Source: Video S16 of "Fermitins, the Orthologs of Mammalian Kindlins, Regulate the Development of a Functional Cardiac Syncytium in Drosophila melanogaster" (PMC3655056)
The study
The authors remove or silence Fermitin 1 and Fermitin 2 (Fit1, Fit2), the fly orthologs of the integrin-binding protein Kindlin-2, and examine the structure and beating of the adult heart.

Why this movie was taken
It is one of a set comparing heart motion between genotypes. This fly carries the Fit1 deletion Fit1Δ161 plus Fit2 RNAi driven by Hand-Gal4 (active in cardiomyocytes, pericardial nephrocytes and gut enterocytes). Hearts of 5-7-day-old adult females were exposed by dissection in artificial haemolymph and filmed over abdominal segments A2 and A3. This is not the raw video: each greyscale frame is the difference from the preceding one, so dark pixels mark movement and white means no detected change. There is no fluorescent marker. Single panel; 300 frames covering about 10 s. No scale bar or printed clock; orientation is not stated. The paper does not explain the blank white band in the frames.

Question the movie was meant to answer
Where and when does the heart preparation move, and how does the timing of movement compare between different regions?

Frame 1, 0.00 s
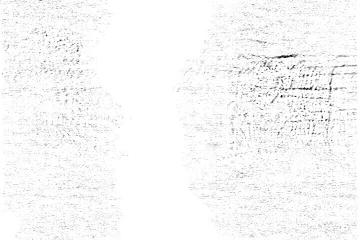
The adult fly heart is a tube of paired cardiomyocytes whose mostly circumferential myofibrils squeeze haemolymph along the abdomen, with longitudinal muscle beneath it and alary muscles and pericardial nephrocytes alongside. Its beat is myogenic: excitation passes from cell to cell, so neighbouring segments normally contract in close coordination. Integrins tie the myofibrils to the matrix and to adjoining cells, and Fermitins, working with talin, help activate and stabilise integrins. Here Fit1 is deleted and Fit2 silenced in cardiomyocytes, so the movie asks whether weakened adhesion leaves the A2 and A3 regions still moving together. Nephrocytes and gut enterocytes also express the driver, so not every effect need originate in heart muscle.

At this instant the preparation is moving unevenly. On one side of the blank band, tissue edges are shifting modestly along several long lines and one crossing line, probably borders of the heart wall or attached muscle; the finest lattice may be partly compression. Across the band, only a weaker, diffuse patch registers. That could mean one region is contracting or relaxing while the other is nearly still, or simply that its edges have less contrast. One difference frame cannot give direction or timing. The band is black in the matching unsubtracted video of this heart, so no tissue detail was recorded there and it cannot be taken as motionless heart.

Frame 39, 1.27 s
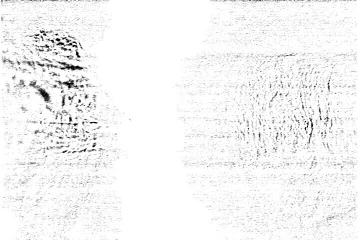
The two heart regions both beat, but only some of their beats coincide. The region that was nearly still at the start, the first region, beats alone at about 0.17-0.33 s and 0.60-0.77 s, each time in two bursts, while its neighbour shows only faint crosswise lines. Both are almost still at 0.43 and 0.84 s. From 0.87 s they move together: the neighbour starts about one frame (0.03 s) ahead, moves most vigorously at 1.07 s, when the first region has nearly finished, and settles by about 1.20 s. By 1.27 s the first region moves strongly again, almost alone. This weakens the suggestion that it merely lacked contrast.

In the matching unsubtracted video, each lone beat of the first region draws its neighbour toward it by about 1% of the tube's width, as expected of a passive lengthwise pull through a continuous tube. At 0.87-0.94 s, by contrast, the neighbour widens by about 4% before it narrows. It was therefore not simply answering the first region; an unseen part of the heart may have contracted first and filled or stretched it. Weaker Fermitin-supported adhesion probably disturbs cardiomyocyte contacts and might let parts of the tube be activated separately, but no control or electrical activity is shown here.

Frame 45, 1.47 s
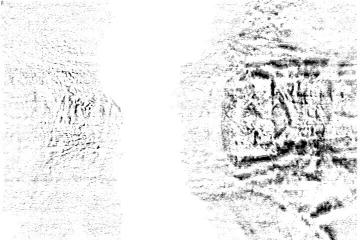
The neighbouring region follows this beat of the first region and takes over most of the movement. The first region moves from about 1.24 to 1.30 s and nearly stops at 1.34 s, as the neighbour starts. Both then move at 1.37-1.40 s. By 1.47 s the neighbour's long borders and interior shift vigorously while the first region is faint.

The first region's two bursts are contraction and relaxation: in the unsubtracted video its borders draw inward during the first and return during the second. The neighbour's wall is far inward by 1.44 s, and its surge at 1.47 s is the start of re-expansion. It begins to narrow roughly 0.1 s after the first region starts, without the widening that came first in its beat at 0.87 s. An impulse passed between cardiomyocytes would explain that order and lag, so the neighbour's beats may arise in more than one way; repeated cycles would help to separate them.

The first region's residual signal at 1.47 s is largely fine crosswise lines, which supports reciprocal pulling through a continuous tube. Oblique strands beside the neighbour move too, perhaps attached muscle being tugged.

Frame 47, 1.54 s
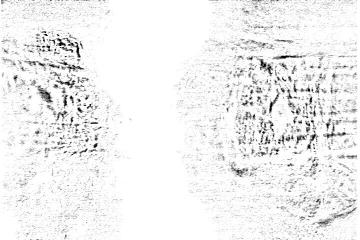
The neighbouring region is probably finishing its relaxation, just as the first region begins to move again. From 1.47 to 1.54 s the neighbour's two long borders register progressively farther apart while their signal thins, as expected if the tube wall springs outward quickly and slows near full width. Elastic recoil and the alary muscles' pull probably drive this widening.

The first region is almost still at 1.51 s, then moves across its interior and long edge by 1.54 s. Such an abrupt start suggests local activation, probably a new contraction, though its direction is not yet visible. It comes only about 0.3 s after this region's last onset, against about 0.43 s between its first two beats, so the first region's own rhythm is uneven as well. A late-relaxing neighbour fits a delayed beat, but does not yet separate slow conduction from independent pacemakers. The finest grid in both regions may be compression, so it is weak evidence for myofibril motion.

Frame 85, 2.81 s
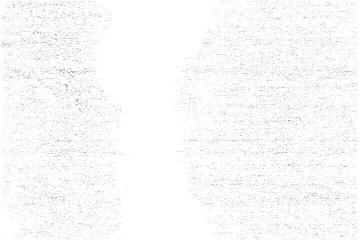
The neighbouring region beats once more and then falls silent while the first region keeps beating. From 1.64 s, as the first region relaxes, the neighbour widens again. Its wall then narrows from about 1.77 s and is largely back out by 1.97 s; at 1.74 s it and the oblique strands beside it move vigorously while the first region barely stirs. The first region's next beat starts near 1.84 s, while the neighbour is still narrow, and draws no new contraction from it. At the first region's beats from 2.24 and 2.57 s the neighbour shows only fine crosswise lines, which strengthens the case that it is being passively pulled lengthwise through a continuous tube. Both regions rest at 2.17 and 2.81 s.

No neighbour contraction appears in any frame from about 2.0 to 2.81 s, so at least two beats of the first region pass without one. The neighbour narrowed 0.2 s or more after the first region's onset at 1.54 s, twice the previous lag, and with the same preliminary widening as at 0.87 s. A single fixed delay cannot explain this. Intermittent conduction block between cardiomyocytes, or a separate source driving the neighbour, would fit better.

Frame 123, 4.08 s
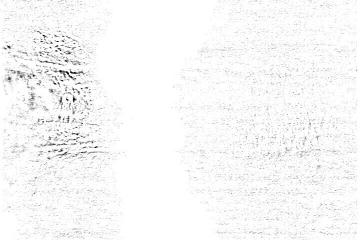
The neighbouring region stays silent through another beat of the first region and then beats, moving first. At the first region's beat from 3.01 s the neighbour shows only crosswise and curved lines inside its wall, with its long borders still, as in passive lengthwise pulling. Both are almost still at 3.24 s. At 3.41 s the neighbour starts to move about one frame before the first region. It widens by about 7% up to 3.51 s, and by 3.58 s its wall is narrowing, some 1.8 s after its previous narrowing. It is still narrow at 3.65 s and then re-expands as the first region fades. The first region beats again from about 3.91 s, and at 4.08 s it is still relaxing while its neighbour barely registers.

The neighbour skips beats, as intermittent conduction block between cardiomyocytes would predict, but a beat in which it moves first is hard to read as a delayed answer. The widening suggests that an unseen stretch of heart contracts first and fills or stretches it. Fly hearts alternate between retrograde and anterograde beats (PMC12965717), so a second site of origin is plausible. Weakened integrin adhesion may disturb cell-cell coupling, but contacts and electrical activity are not shown here.

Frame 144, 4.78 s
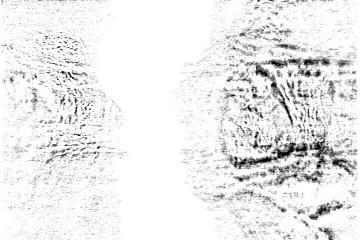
The neighbouring region misses one more beat of the first region and then starts the next in the same frame as it. The first region contracts and relaxes from about 4.35 to 4.55 s while its neighbour shows only the crosswise lines of passive pulling. Both rest at 4.21, 4.31 and 4.58 s. At 4.62 s both begin to move together. The neighbour's borders and the oblique strands then move vigorously. Its borders are close together at about 4.68-4.75 s and farther apart by 4.78 s, so its wall has contracted and is re-expanding. The first region's motion at 4.78 s is its own relaxation, since its borders are returning outward.

This time the neighbour narrows without widening first, and with no measurable lag. The two regions can therefore still be activated almost together, so whatever separates them is intermittent. The first region's beat was early, about 0.27 s after its last onset against roughly 0.43-0.47 s for the two before. An impulse that crosses only sometimes would fit, but so would one source elsewhere triggering both regions on this beat.

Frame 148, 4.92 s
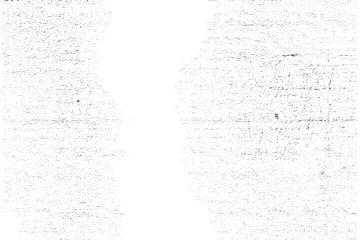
The neighbouring region completes its relaxation, and both regions come to rest together. Its long borders shift outward most between 4.78 and 4.82 s, then creep and fade, leaving mainly fine interior motion at 4.85-4.88 s and almost none by 4.92 s. This decelerating widening strengthens the case that the previous frame showed re-expansion. It is what would be expected as myofibrils let go and elastic recoil, with the pull of the alary muscles, carries the wall toward its resting width.

The first region does not build into a new beat. It finishes its own relaxation as its motion nearly vanishes at 4.82 s, then shows only faint crosswise lines at 4.85 s and stops. That brief return is probably a reciprocal tug, because in the unsubtracted video the region slides slightly toward its neighbour and back while the neighbour re-expands.

This shared rest follows a beat that both regions began together, but one matched beat does not mean restored synchrony. The next onset will test whether conduction again fails or lags.

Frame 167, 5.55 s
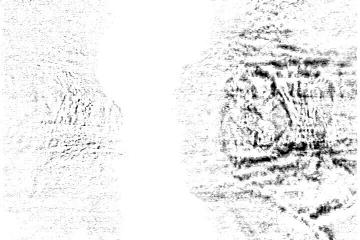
The neighbouring region skips one beat of the first region and answers the next. The first region beats from about 5.05 to 5.25 s, rests at 5.28 s, and starts again at 5.32 s, only 0.27 s after its previous onset. Through the first of these beats and the start of the second its neighbour shows only fine crosswise lines, as expected if the continuous tube is pulled passively lengthwise. By 5.42-5.45 s the neighbour's long borders and the oblique strands beside them move vigorously. At 5.55 s one border is springing outward, so the wall is already re-expanding, while the first region has faded to the faint lines of a reciprocal tug.

The neighbour thus starts about 0.1 s after the first region, much as at 1.34 s, and again narrows without widening first. A short, repeatable lag on the beats that get through, and none on the beat that does not, fits intermittent conduction between cardiomyocytes. Fermitin loss might cause this by weakening their contacts; in other fly hearts, severe loss of integrin-linked kinase brings arrhythmia and poor cardiomyocyte adherence (PMC4032615). The neighbour could also be triggered by stretch or follow its own pacemaker.

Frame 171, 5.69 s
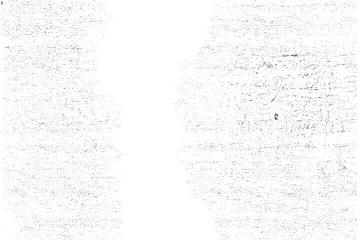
The neighbouring region finishes re-expanding and the heart returns to rest, confirming the relaxation inferred at 5.55 s. Both long borders move outward, farthest by 5.59 s and then in smaller steps, while the oblique strands beside them quieten. By 5.62-5.65 s mainly fine interior lines remain, and by 5.69 s almost nothing moves. This slowing fits myofibrils releasing tension while elastic recoil, and probably alary-muscle pull, restores the tube's width.

The first region starts no new beat. It nearly stills at 5.59 s, shows faint crosswise motion at 5.62 s and stops again, as it did late in the neighbour's relaxation at 4.85 s. That repetition favours a mechanical tug or recoil through the joined tube over local excitation.

The neighbour thus settles about 0.77 s after its last rest at 4.92 s, against roughly 1 s between the sampled rests at 3.88 and 4.92 s. This hints at irregular beating, compatible with intermittent conduction or an unsteady local pacemaker.

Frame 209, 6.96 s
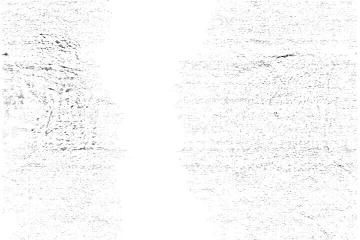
The neighbouring region now beats three times at a steady rate, each time widening before it narrows, while the first region beats four times at a shifting phase. The neighbour's widening starts near 5.75, 6.20 and 6.64 s. At 5.89, 6.32 and 6.76 s its interior, borders and oblique strands move in nearly the same pattern as the wall narrows, about every 0.43 s. By 6.52 and 6.96 s its border is back outward and mostly quiet, as expected late in relaxation. My hint of irregular beating at 5.69 s therefore does not hold for this stretch.

The first region starts at about 5.79, 6.02, 6.45 and 6.89 s. Its 5.79 s beat coincides with the neighbour's, its 6.02 s beat begins while the neighbour is still re-expanding, and at 6.22 and 6.66 s it is finishing a beat just as the neighbour starts to widen. Its faint crosswise lines at 6.32 and 6.76 s are probably reciprocal pulling. At 6.12 s the roles reverse, with the first region relaxing strongly beside a quiet neighbour.

Narrowing thus follows the first region's onset by anywhere from about 0.1 to 0.3 s. A steady rhythm that begins with widening and is not tied to the first region favours a second source driving the neighbour, although delayed conduction with a changing lag is not excluded.

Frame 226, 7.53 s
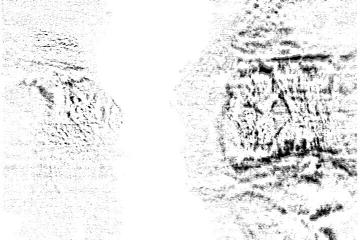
The neighbouring region runs most of another beat, and this time its widening, contraction and relaxation can be told apart. The first region finishes one beat by 7.09 s, when both regions are quiet, and starts another at 7.12 s, only 0.23 s after its last onset. Its neighbour shows only the crosswise lines of passive pulling through the lull at 7.22 s. As the first region relaxes at 7.26-7.32 s, the neighbour widens by about 6% and its far end is drawn away from the first region. Its borders are then drawn inward by 7.42 s, as expected when circumferential myofibrils shorten, and are springing back out by 7.53 s. The first region's renewed motion at 7.53 s is probably the start of its next beat.

The neighbour starts about 0.13 s after the first region and narrows about 0.3 s after it. Its steady 0.43 s rhythm has also broken: the gap between narrowings is about 0.67 s. That argues against a strictly regular pacemaker in the neighbour. The widening suggests that an unseen stretch of heart on its far side contracted first, so the impulse may have arrived from there; delayed conduction from the first region or stretch triggering remains possible.

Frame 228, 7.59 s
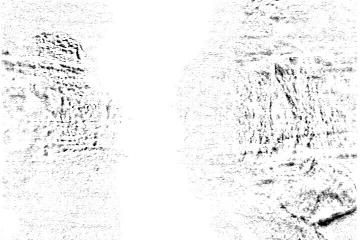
The first region is starting its next beat just as its neighbour finishes relaxing. The neighbour's vigorous border motion at 7.53 s falls sharply by 7.56 s, when one long border edges slightly farther out and its curved end still creeps, as expected late in recoil. By 7.59 s both long borders are nearly quiet. Over the same steps the first region's motion grows and spreads to its long edges, unlike the fading tugs at 4.85 and 5.62 s.

The neighbour's interior crosswise lines return at 7.59 s, consistent with lengthwise pulling by the first region. An oblique strand also quietens at 7.56 s and moves strongly at 7.59 s. These strands have moved with each narrowing of the neighbour so far, so this is probably the first sign that its next contraction is beginning, within about 0.07 s of the first region's onset and before its wall has fully come to rest. A lag that short would fit an impulse passed along the cardiomyocytes.

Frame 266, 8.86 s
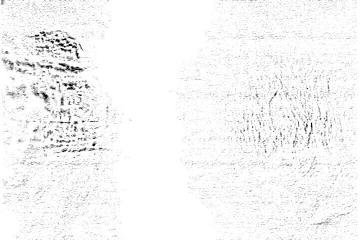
The neighbouring region beats twice and then skips one beat of the first region. It narrows again by 7.66 s, only about 0.23 s after its last narrowing and about 0.1 s after the first region's onset, without widening first. It is still recoiling at 7.79 s. Both regions are nearly at rest by 7.89 s. At 7.96 s both start together; this time the neighbour widens until about 8.03 s, narrows at 8.09 s and is re-expanding at 8.23 s. The first region's faint motion at 8.03 s is the lull between its contraction and relaxation. The first region then beats alone from about 8.40 to 8.60 s, while its neighbour shows only the crosswise lines of passive pulling. Both rest around 8.66 s. By 8.86 s the first region is contracting again, and its neighbour's borders have not yet moved.

No neighbour contraction appears in any frame between 8.3 and 8.86 s, so the skipped beat is secure. One beat followed the first region at a short lag, one began with it and with widening, and one failed, which fits neither a fixed delay nor one steady pacemaker in the neighbour. Intermittent conduction between cardiomyocytes, with a second source sometimes reaching the neighbour, would cover all three.

The oblique strands move strongly at 7.59 and 8.06 s, each time as the wall starts to narrow, so they mark the neighbour's contraction well.

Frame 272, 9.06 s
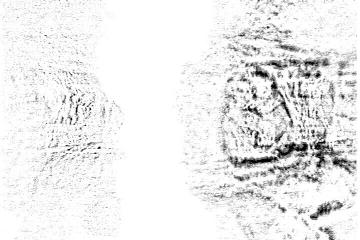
The neighbouring region answers this beat of the first region and contracts, pauses and begins to re-expand. As the first region's motion fades at 8.90 s, the oblique strands and then the neighbour's upper border begin to move. By 9.00 s that border has been drawn inward, as expected if circumferential myofibrils are shortening, and motion briefly drops, probably near maximum contraction. At 9.03-9.06 s both borders shift outward, probably by elastic recoil and alary-muscle pull. The first region's second burst at 8.96-9.00 s is its relaxation; by 9.06 s mainly faint crosswise lines of a reciprocal tug remain.

The neighbour starts about 0.1 s after the first region, whose onset was near 8.83 s, and narrows without widening first, as in its beats at 1.37 and 5.45 s. Its narrowings near 7.66, 8.09 and 8.96 s are about 0.43 and 0.87 s apart. That doubling, together with the first region's lone beat from 8.40 s, fits one dropped beat and intermittent conduction between cardiomyocytes, although a neighbour pacemaker that sometimes fails could look the same.

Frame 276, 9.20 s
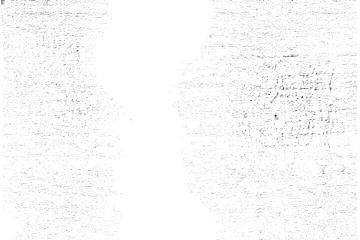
The neighbouring region completes its relaxation and both regions return to rest, ending the late beat. Its borders spring outward through 9.10 s and lose most of their motion by 9.13 s, and only fine interior lines persist to 9.16 s. This again fits fast release and recoil that slow near full width. The oblique strands quieten alongside, consistent with sharing its beat.

The first region starts no new beat. It nearly stills at 9.10 s, stirs in faint crosswise lines at 9.13 s and stops by 9.20 s. This third repeat of the sequence late in the neighbour's relaxation strengthens the case for mechanical recoil through the joined tube.

The neighbour's whole beat lasted about 0.3 s, or some nine frames, so nothing like it could hide in the stillness around 8.66 s. It can thus miss a beat of the first region completely and contract fully on the next. Failed conduction between poorly adhering cardiomyocytes would explain the miss, although its cause is not shown.

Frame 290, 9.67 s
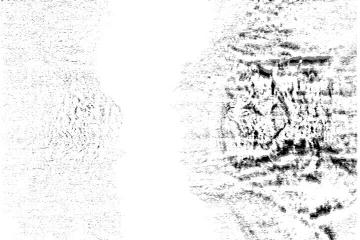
The neighbouring region beats again, late after the first region and with widening before it narrows. The first region starts from rest by 9.26 s, slackens at 9.36 s and shows a second burst at 9.40-9.43 s, its relaxation. Its neighbour shows mainly the crosswise lines of lengthwise pulling until 9.43 s, when its lower border begins to stir. That border moves outward through 9.50 s, so the wall widens by about 5%. By 9.60 s the upper border lies well inward. At 9.67 s the still narrow wall is springing back out, while the first region shows only faint tugging.

Narrowing comes about 0.6 s after that at 8.96 s, so the 0.43 s spacing does not hold here, again arguing against a steady independent pacemaker. It also comes nearly 0.3 s after the first region's onset, against about 0.1 s in the last beat. The long-lag beat begins with widening and the short-lag beat did not, so the two may be activated differently: one by an impulse from the first region, the other from an unseen stretch of heart that contracts first. Conduction that merely varies in speed would not obviously produce the widening.

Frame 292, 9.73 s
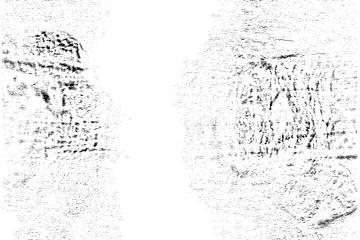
The first region starts its next beat before its neighbour has fully relaxed, so the regions again overlap out of phase. Its motion appears at 9.70 s and by 9.73 s has strengthened along its long edges and interior. Such growth, as at 7.59 s, suggests local activation rather than the brief recoil seen late in other beats. Meanwhile the neighbour's upper border moves outward in shrinking steps and nearly stills, as expected late in elastic recoil. The neighbour's remaining crosswise lines probably mix that recoil with lengthwise pulling.

The first region's onsets near 9.26 and 9.70 s are about 0.44 s apart, close to the spacing of its two previous beats. It thus keeps a fairly regular rhythm here, unlike its early beats at 0.90, 4.62 and 7.12 s, while its neighbour's delay varies. That fits unreliable conduction between cardiomyocytes or a second source reaching the neighbour. If the neighbour is still refractory after its late beat, the next impulse might fail, but this is not yet shown. An oblique strand also moves at 9.73 s, which could be late recoil or early activation.

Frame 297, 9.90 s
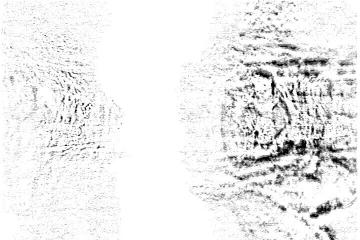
The impulse probably does get through this time: the neighbouring region starts contracting about 0.1 s after the first region's onset, so the failure I suggested from refractoriness did not happen. The oblique strands strengthen through 9.77 s, making their motion at 9.73 s at least partly early activation. Muscle along the wall then moves at 9.80 s, and the upper border is farther in by 9.83 s. Strand and border motion drop at 9.87 s, probably near peak contraction, before a vigorous surge at 9.90 s as the border springs back outward.

The first region nearly stills at 9.80 s and shows a second burst at 9.83 s, its relaxation while its neighbour still contracts.

The neighbour's narrowing comes only about 0.27 s after the last one, following a gap near 0.6 s, and this time without widening first. Such uneven spacing and a shortened lag argue against conduction that slows progressively to failure. The lag matches those of the other beats that lacked widening, as expected if an impulse crosses from the first region in about 0.1 s whenever it crosses at all. Extra beats from an unstable local pacemaker would also fit; electrical activity is not shown.

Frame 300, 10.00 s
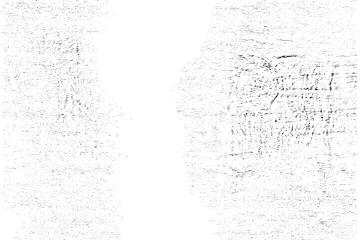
The neighbouring region completes re-expansion, and both regions settle toward rest as the movie ends. Its long borders spring outward through 9.93 s. They then lose most of their motion by 9.97 s, when mainly fine interior lines register, and only a trace remains by 10.00 s. This confirms relaxation after the 9.90 s surge and again fits myofibril release with elastic recoil and probably alary-muscle pull. The first region nearly stills at 9.93 s, stirs faintly crosswise at 9.97 s and fades, a fourth repeat of the probable mechanical tug.

From the strands' first activity near 9.73 s, this early beat lasted about 0.27 s, close to the 0.3 s of the beat ending at 9.20 s. The neighbour can thus still contract and relax quickly after a short interval, so here the more obvious defect is when it is activated. Intermittent conduction between poorly adhering cardiomyocytes explains the skipped beats and the short-lag ones. The late beats that begin with widening suggest a second source of activation as well, and one fly cannot establish the cause.

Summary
The fly heart is a muscular tube whose beat is myogenic and passes from cardiomyocyte to cardiomyocyte, so adjoining segments should contract in close order. In this Fermitin-deficient heart, the region on one side of the blank band (the first region) beats about 26 times in 10 s and its neighbour about 15. Both contract and relax fully, but their timing relation is unstable. The neighbour stays silent through whole beats of the first region, for example those from 0.17, 0.60, 2.24, 2.57, 3.01, 3.91, 4.35, 5.05 and 8.40 s. Its own beats are of two kinds. In about six (near 1.37, 4.68, 5.45, 7.66, 8.96 and 9.83 s) it starts within about 0.1 s of the first region and simply narrows. In about nine (starting near 0.87, 1.64, 3.41, 5.75, 6.20, 6.64, 7.26, 7.96 and 9.43 s) it first widens by about 3-7% and then narrows, at no fixed delay; at 0.87 and 3.41 s it even moves before the first region. Intermittent conduction between poorly adhering cardiomyocytes explains the skips and the short lags; the widening-first beats suggest a second source of activation.

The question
The movie answers where and when movement occurs, within the limits of the field. Both regions move, as do oblique strands beside the neighbour, with shared rests between bursts (4.92, 5.69, 9.20 s). The regions are not synchronous: the first beats alone at 2.61, 4.08 and 8.43 s, and the neighbour dominates at 1.07 and 9.06 s. Narrowing of the neighbour follows the first region's onset by anything from almost nothing (4.62 s) to about 0.3 s (6.35, 7.42, 9.57 s). The first region is irregular too, mostly beating every 0.37-0.47 s but with intervals of 0.23-0.30 s. In the paper's w1118 movement movie the two ends of the field make 21 beats each, matched to within one frame (0.03 s), and in the Fit1Δ161, UAS-Fit2 RNAi fly without driver they make 23 each, one or two frames apart. Asynchrony is therefore clear against those two flies, but its cause is not: the movie shows no electrical activity or junctions, gut or nephrocyte effects are possible, and the band is dark, so motion there is unknown.

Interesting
The quiet region often shows only crosswise lines while the other moves (5.35, 9.06 s). When the first region contracts alone, the neighbour is drawn toward it by about 1% of the tube's width, so the tube still transmits force when excitation does not cross. Mechanical and electrical coupling may be affected differently. Confidence is moderate to high for the tug and low for the electrical reading. Calcium imaging with tracking of wall landmarks would test it.

The neighbour's widening before some beats (3.41-3.51, 7.29-7.36 s), with its far end drawn away from the first region, may mean that an unseen part of the heart contracts first and fills or stretches it. Fly hearts alternate between retrograde and anterograde beats (PMC12965717), so the neighbour may lie between two sources. Confidence is high for the widening and low to moderate for its cause. Filming or calcium imaging of the whole heart, or cutting it on one side of the neighbour, would show where each beat starts.

The neighbour's early beat, narrowed at 9.83 s after narrowing near 9.57 s, still relaxes by about 10.00 s and lasts much like the beat ending at 9.20 s (about 0.27 against 0.3 s). Its contractile machinery may recover well despite erratic activation. Confidence is moderate for timing, low for force. Pacing at set intervals while measuring wall diameter and membrane voltage, with controls, would test this.

